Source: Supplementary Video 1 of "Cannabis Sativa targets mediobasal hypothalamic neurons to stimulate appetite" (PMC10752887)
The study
The authors expose rats and mice to vaporized cannabis plant matter or air, measure feeding and food seeking, and test whether neurons of the mediobasal hypothalamus (MBH) take part, using in vivo calcium imaging, slice recordings and chemogenetics.

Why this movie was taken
It gives representative recordings from the calcium imaging experiment. Male C57BL/6J mice carried the calcium sensor GCaMP6s (synapsin promoter, so mixed neuron types) in the MBH, imaged through an implanted GRIN lens with a head-mounted miniscope while moving freely. Grey scale; brighter means higher calcium. Food-restricted mice got 5 min of air on day 1 and 200 mg cannabis vapor on day 2; about 30 min later they spent 10 min in an open field without food, then 10 min with high-fat diet. Four labelled panels: air (top), cannabis (bottom); anticipation (left; approach to the food zone), consumption (right). Frame interval, playback speed, scale and display scaling are not given, nor whether all panels show one mouse.

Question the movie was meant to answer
Does the activity of MBH neurons differ between air and cannabis, during food anticipation or consumption, and if so in which cells?

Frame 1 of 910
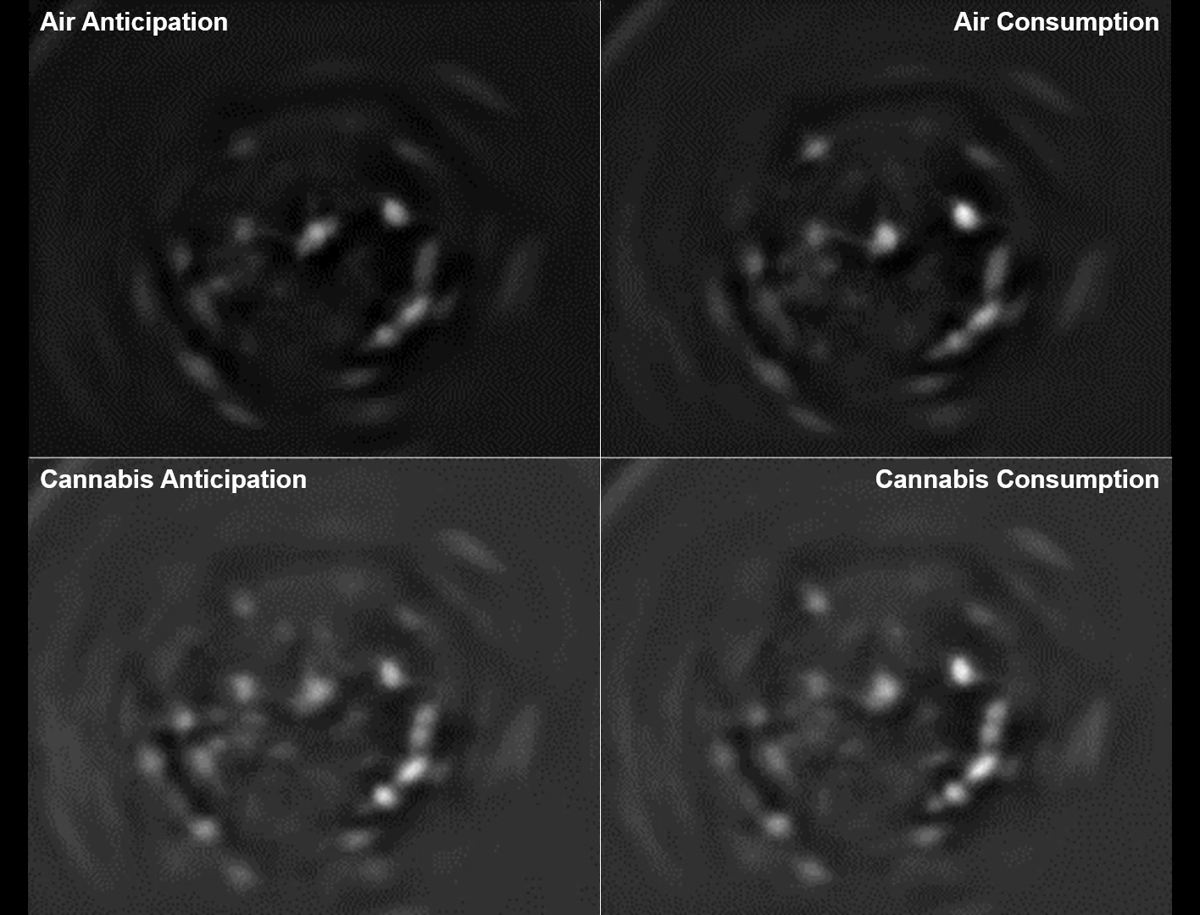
The mediobasal hypothalamus is a hub for appetite, and this movie follows its neurons through GCaMP6s, which brightens when firing opens voltage-gated calcium channels and calcium enters the soma. In other work, the arcuate nucleus in this region holds AgRP neurons, active in hunger and rapidly slowed, though not silenced, when food becomes available, while putative POMC neurons, linked to satiety, change in the opposite direction (PMC4498165). The synapsin promoter labels both kinds and others, so no cell here can be typed by its signal. THC from cannabis acts on CB1 receptors, largely presynaptic; in the arcuate nucleus they sit mostly in GABAergic cells contacting AgRP neurons (PMC11331011), and elsewhere on glutamate terminals too, so a given neuron could be disinhibited or lose drive. The experiment asks which cells change as a food-restricted mouse approaches food and then eats.

At this first moment a minority of neurons are bright: one near the centre, one beside it, and a chain along one flank of the field. Nearly the same constellation recurs in all four panels, so these are probably the same neurons in one mouse, allowing cell-by-cell comparison. The neuron beside the central one starts brighter in both consumption recordings than in the matching anticipation ones, by more than the chain does, so its calcium may already differ with feeding state. Several flank cells look rounder and brighter under cannabis, but the raised background there suggests different scaling or focus. One frame cannot separate resting calcium, sensor level and a passing transient. The stretched outer shapes are probably cells distorted by the lens edge.

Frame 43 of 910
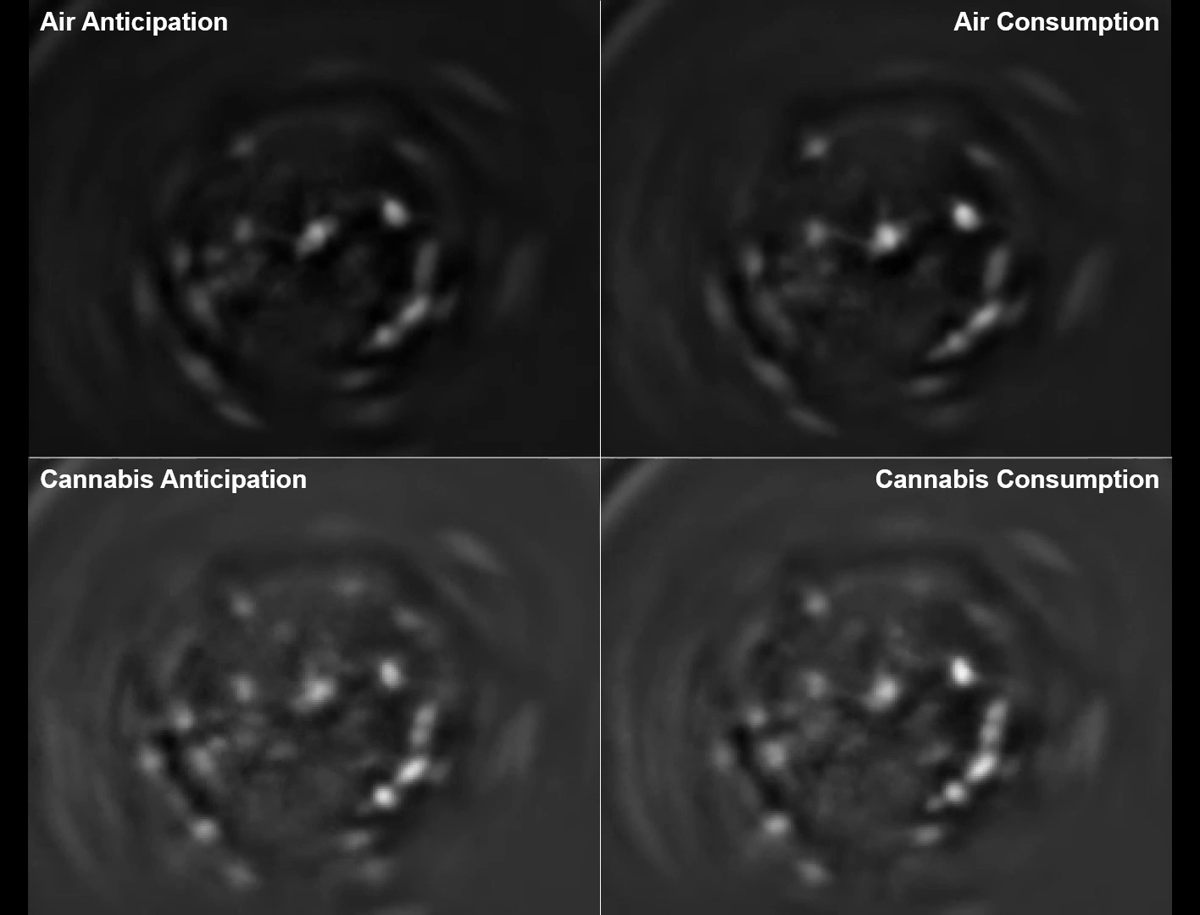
During air consumption, the hypothalamic neuron beside the central one loses about a sixth of its brightness by frame 35 and stays lower. The second cell of the bright flank chain dims with it, while the rest of the chain loses less and the central neuron brightens slightly. Uneven change among neighbours argues against uniform dimming, so firing in this pair has probably slowed, although without the behaviour it cannot be tied to eating. During air anticipation, a small neuron between the centre and the dimmer flank roughly doubles in brightness, the clearest single gain so far.

Under cannabis anticipation, the central neuron, the one beside it and a cell at the middle of the upper rim brighten modestly by about frames 20–35, and the neuron beside the centre then falls back. During cannabis consumption, the dimmer-flank cells begin to gain while the neuron beside the centre holds.

The persistent brightness of most other cells fits tonic firing, since GCaMP6s decays slowly and blurs regular spikes into a plateau, but fits strong sensor expression or high resting calcium equally well. The rounder flank cells on the cannabis day persist too, which makes a brief transient less likely; a lasting drug effect or a different focal plane remains possible.

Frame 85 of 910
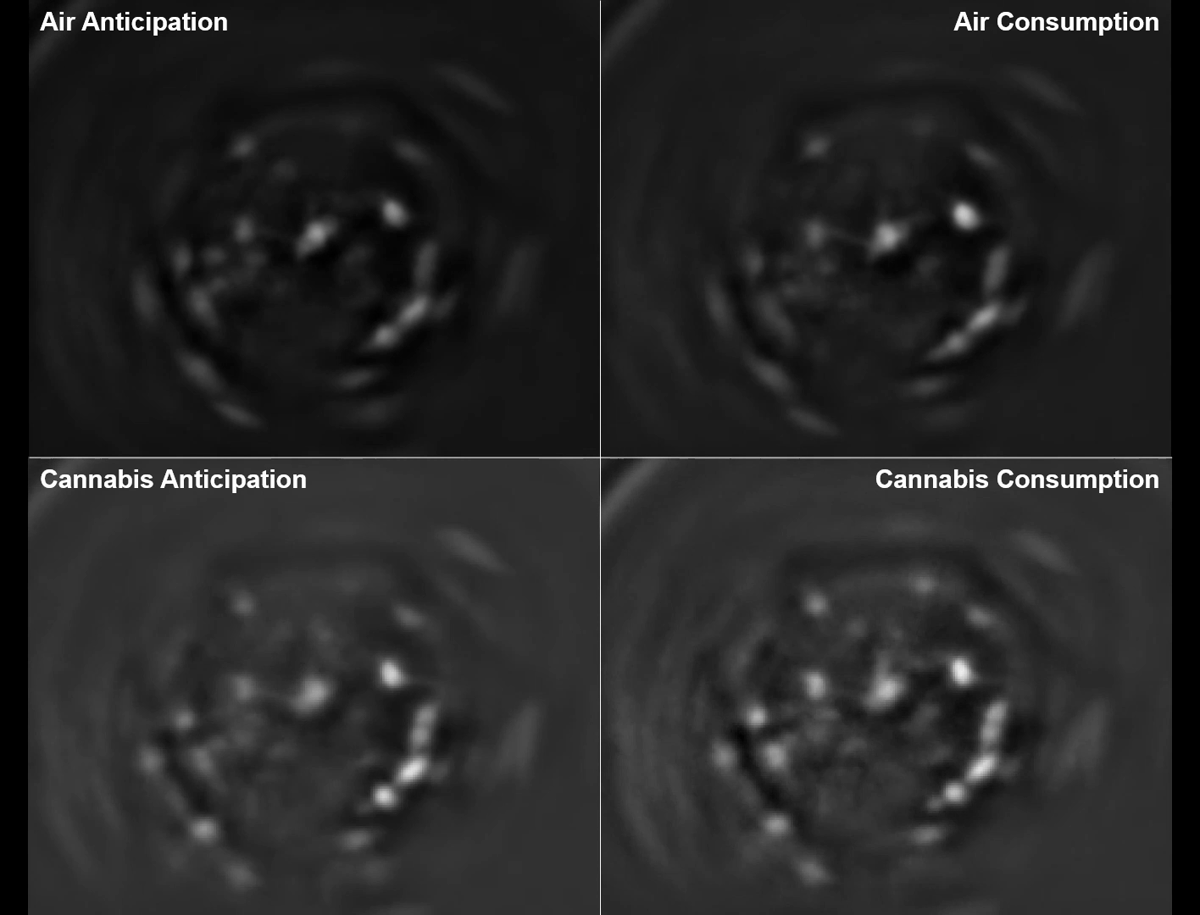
Under cannabis, a subset of hypothalamic neurons gains calcium during consumption. The mid-rim cell, the cell on the central neuron's other side and the uppermost dimmer-flank cell brighten together by a third or more from about frame 45 and stay high, while the central neuron, the one beside it and most of the chain barely change. Common synaptic input, or CB1 receptors reducing GABA release onto several cells, could produce this. The dark surrounds deepen too, so focus may contribute, though background filtering can also darken the halo around a brightening cell. Without the behaviour, I cannot tie the rise to a bite.

During cannabis anticipation, the same kinds of cells go the other way: dimmer-flank cells, the mid-rim cell and the central neuron lose calcium. The neuron beside the centre dips until about frame 60, then recovers and ends brighter than it began. A display change shared by the panels cannot explain opposite changes.

Air consumption is not steady either. The central neuron, the cell on its other side, an upper-rim cell and the uppermost dimmer-flank cell lose roughly a sixth to a fifth of their brightness, so group changes occur without the drug. During air anticipation, the neuron beside the centre dims by about a tenth.

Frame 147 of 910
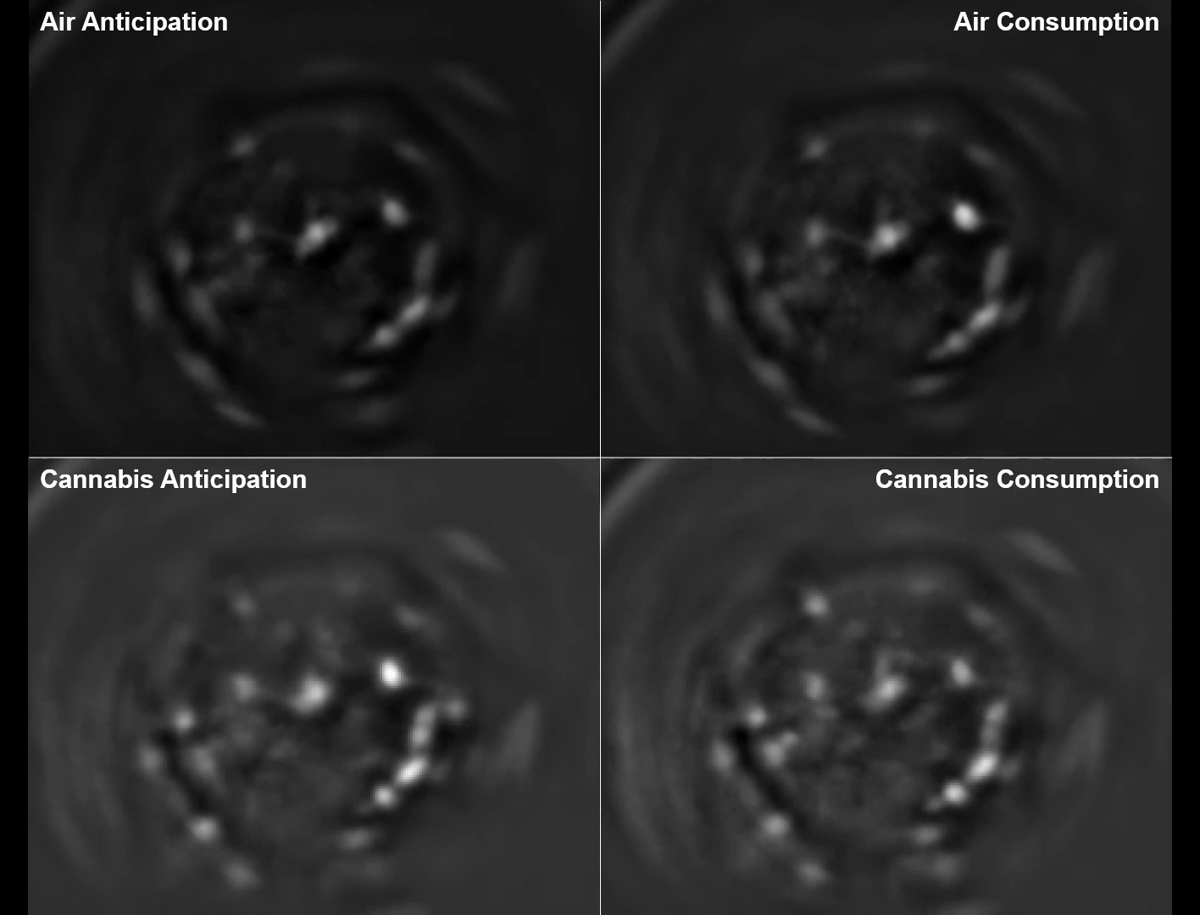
During cannabis anticipation, several neurons enter a bout of activity. A neuron just outside the bright flank chain, barely visible before, switches on between about frames 91 and 105, peaks near frame 127 at more than twice its starting brightness, then begins to decline. The neuron beside the central one rises by about a quarter over the same period, joined by the central neuron and the second chain cell, while the lowest chain cell loses about a tenth. Neighbours moving in opposite directions make rescaling or a focus shift an unlikely sole cause, and the outer cell's fast rise and slower fall fit GCaMP6s reporting a burst of firing, through added excitation or less inhibition.

During cannabis consumption, the neuron beside the centre loses about 30% of its brightness and stays dim, and the second chain cell falls with it, which suggests lost shared drive. The dimmer-flank cells, the cell on the central neuron's other side and the mid-rim cell first brighten further, to about frame 120, and then fade. In other work AgRP neurons lower their firing around feeding (PMC4498165), but these cells cannot be typed.

Under air, the neuron beside the centre stays at its already reduced level during consumption, and other changes are small. One air session cannot establish that cannabis causes the difference.

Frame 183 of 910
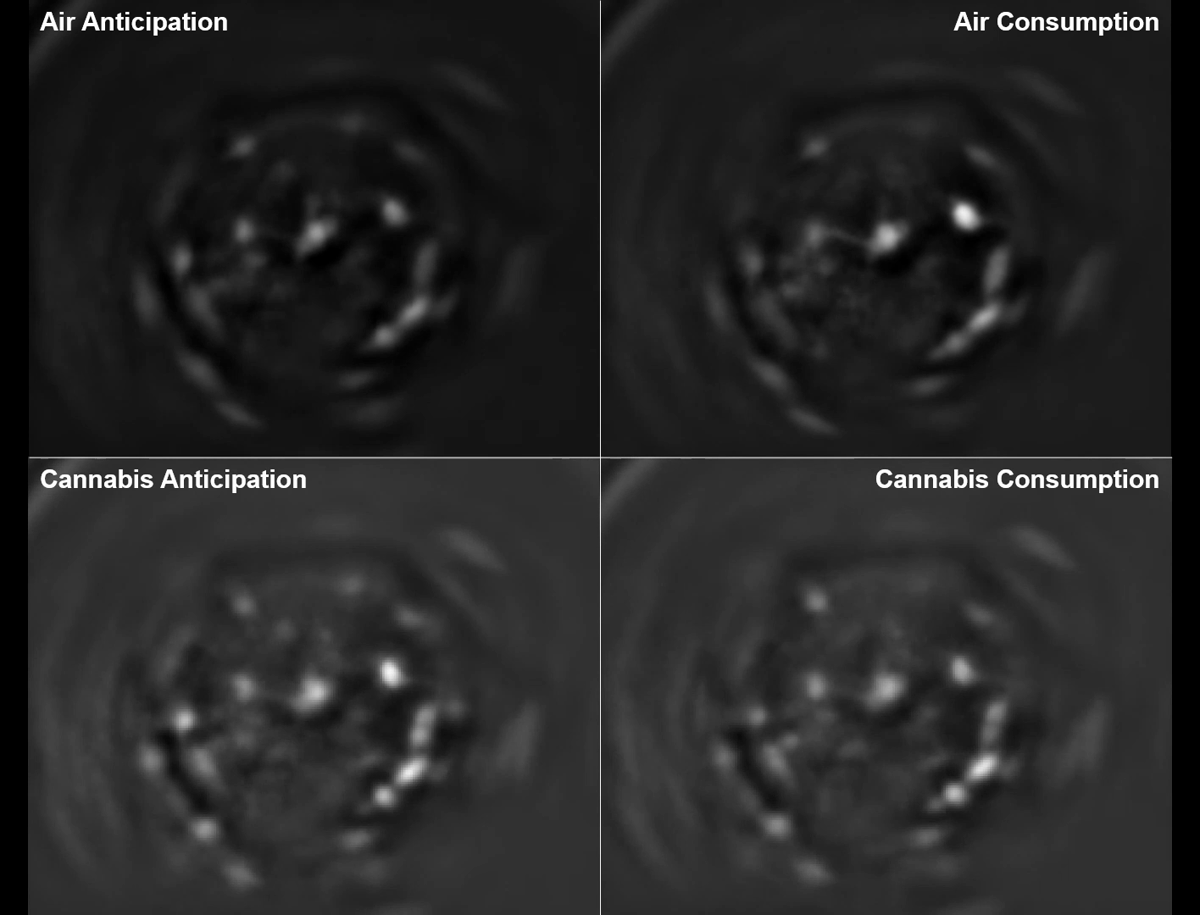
The outer neuron that switched on during cannabis anticipation is now losing calcium: it fades gradually while the adjoining chain stays bright. That asymmetry supports a finite bout of firing, with spiking slowing and GCaMP6s following as calcium is pumped out and buffered, and argues against a lasting drug-induced rise in this cell. The neuron beside the centre also begins to decline from its peak. Meanwhile the uppermost dimmer-flank cell and the mid-rim cell brighten by a fifth or more, so calcium changes cell by cell rather than across the population.

During cannabis consumption, the dimmer-flank cells that had risen together keep fading together, gradually, and the neuron beside the centre and the second chain cell remain low. Shared loss of synaptic drive could explain the flank group's fall, but fine contrast softens with it, so a focus or pooled-fluorescence change remains possible.

Under air consumption, the neuron beside the centre regains its calcium, by about 15%, and the second chain cell recovers with it, so its earlier drop was a reversible pause that needs no drug. During air anticipation, the uppermost dimmer-flank cell brightens by about a third, with the cell on the central neuron's other side and the mid-rim cell, so this group's rises are not unique to cannabis.

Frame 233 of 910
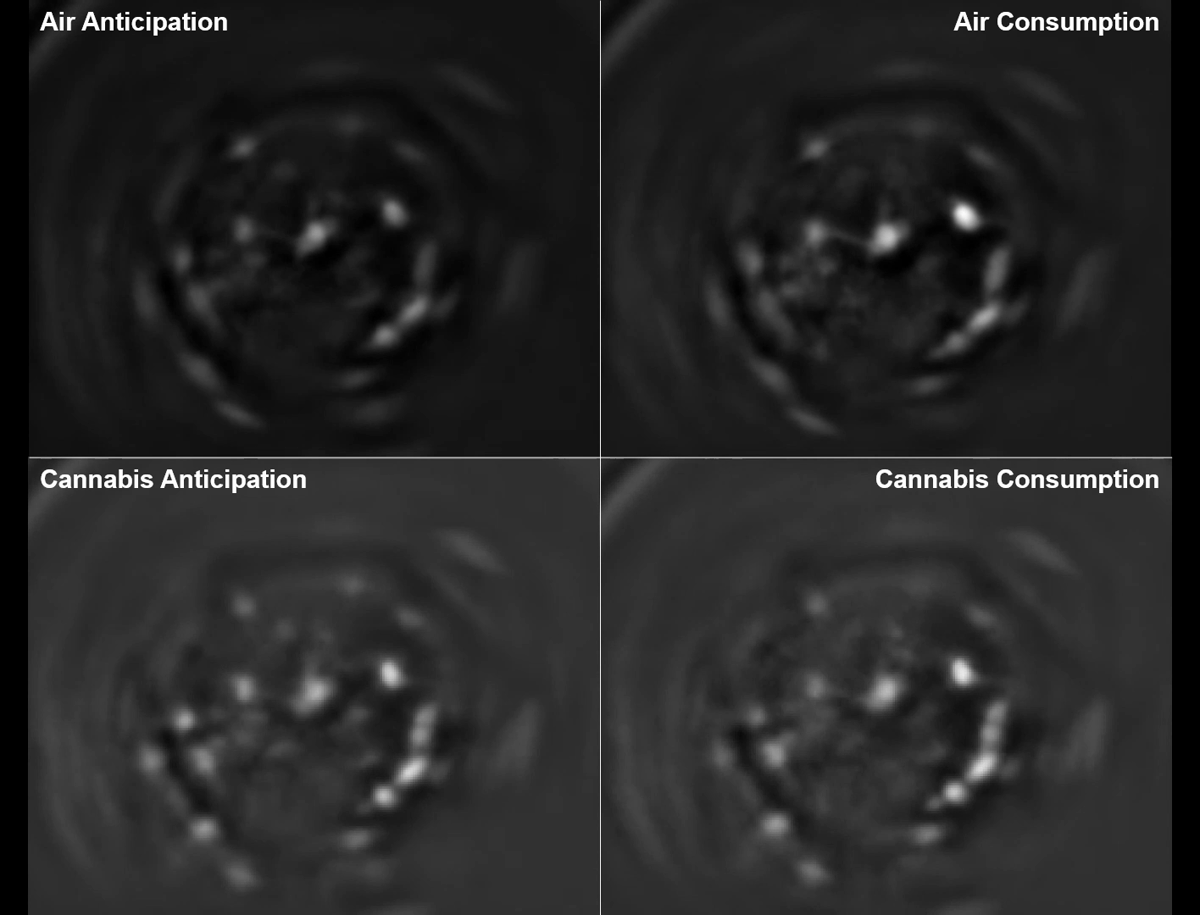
Under cannabis, hypothalamic neurons move in opposite directions during consumption. The neuron beside the central one regains more than a third of its brightness by about frame 217 and stays bright, and the second chain cell rises with it in the same proportion, so firing in both has probably resumed. Over the same period an upper-rim cell, the cell on the central neuron's other side and the uppermost dimmer-flank cell fade, while the central neuron gains only slightly. Uniform rescaling cannot produce opposite changes, although local focus or background subtraction could contribute. Different synaptic inputs, or reciprocal inhibition, could explain the split; the movie shows no connections. The recovery also means the earlier drop was a reversible pause, not a lasting suppression by cannabis or eating.

During cannabis anticipation, the outer neuron fades to near background, completing its bout, and the neuron beside the centre loses calcium late, ending the gain it made alongside that bout. The uppermost dimmer-flank cell fades too.

Under air anticipation, the uppermost dimmer-flank cell and the cell on the central neuron's other side give back much of their recent rise. During air consumption, the central neuron and the cell on its other side brighten by about a tenth or more while the neuron beside the centre stays at its recovered level.

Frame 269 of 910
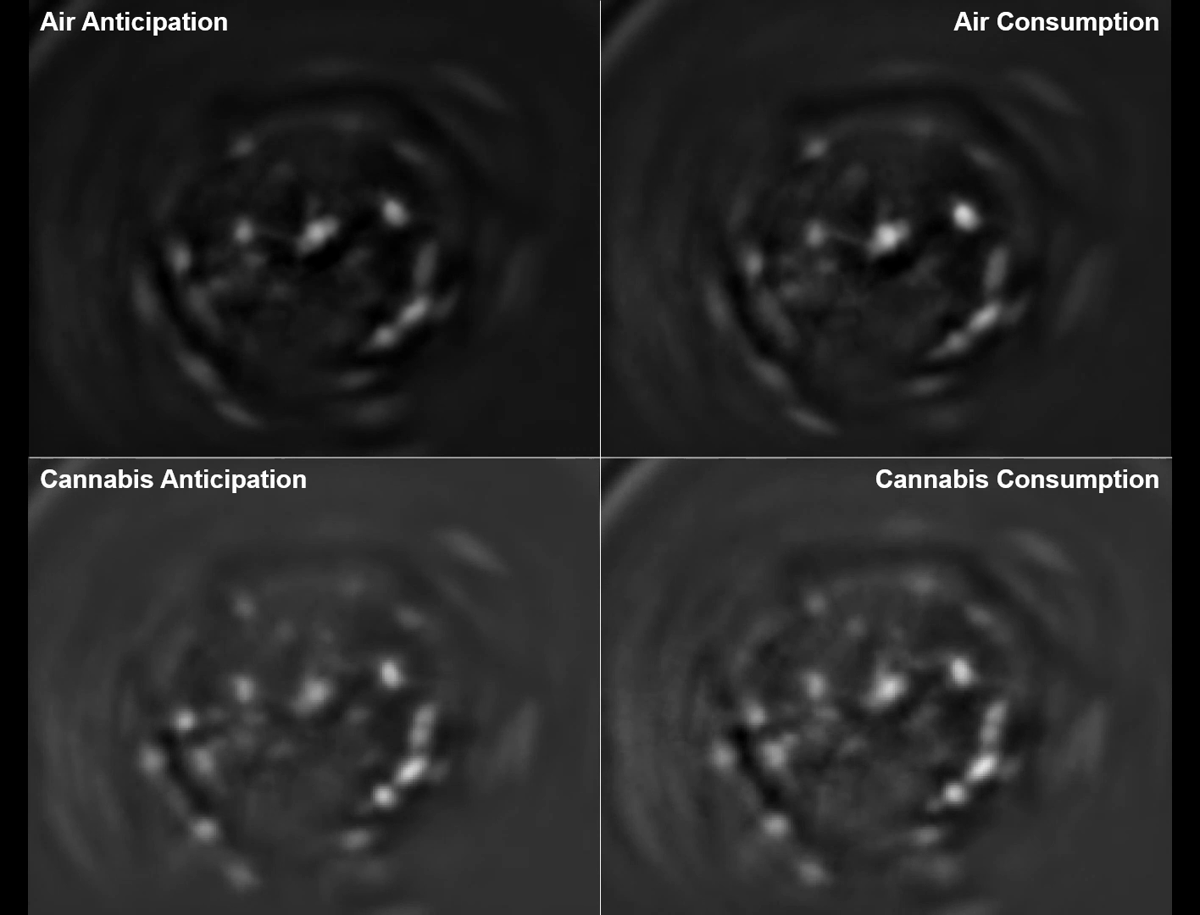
Under cannabis, the opposing pattern during consumption has reversed. The hypothalamic neuron beside the central one holds its calcium until about frame 245, then dims, while the dimmer-flank cells, the mid-rim cell, the cell on the central neuron's other side and, more weakly, the central neuron brighten. Most of the flank chain changes little. Two swings in opposite senses fit cells driven by alternating or mutually inhibitory inputs, each pausing and resuming rather than being held on or off by the drug. Small axial movements of the tissue could also trade some cells' focus for others', although the steady chain argues against a large shift. During cannabis anticipation, the neuron beside the centre continues to lose calcium and no new bout begins.

The same split appears under air. During consumption, the neuron beside the centre loses about a sixth of its brightness late, with the second chain cell, as the uppermost dimmer-flank cell reaches a peak near frame 260. Neither its dips nor their pairing with flank gains therefore require cannabis. During air anticipation, the cell on the central neuron's other side rises by about two fifths to a brief peak near frame 260, and the uppermost dimmer-flank cell and central neuron brighten too.

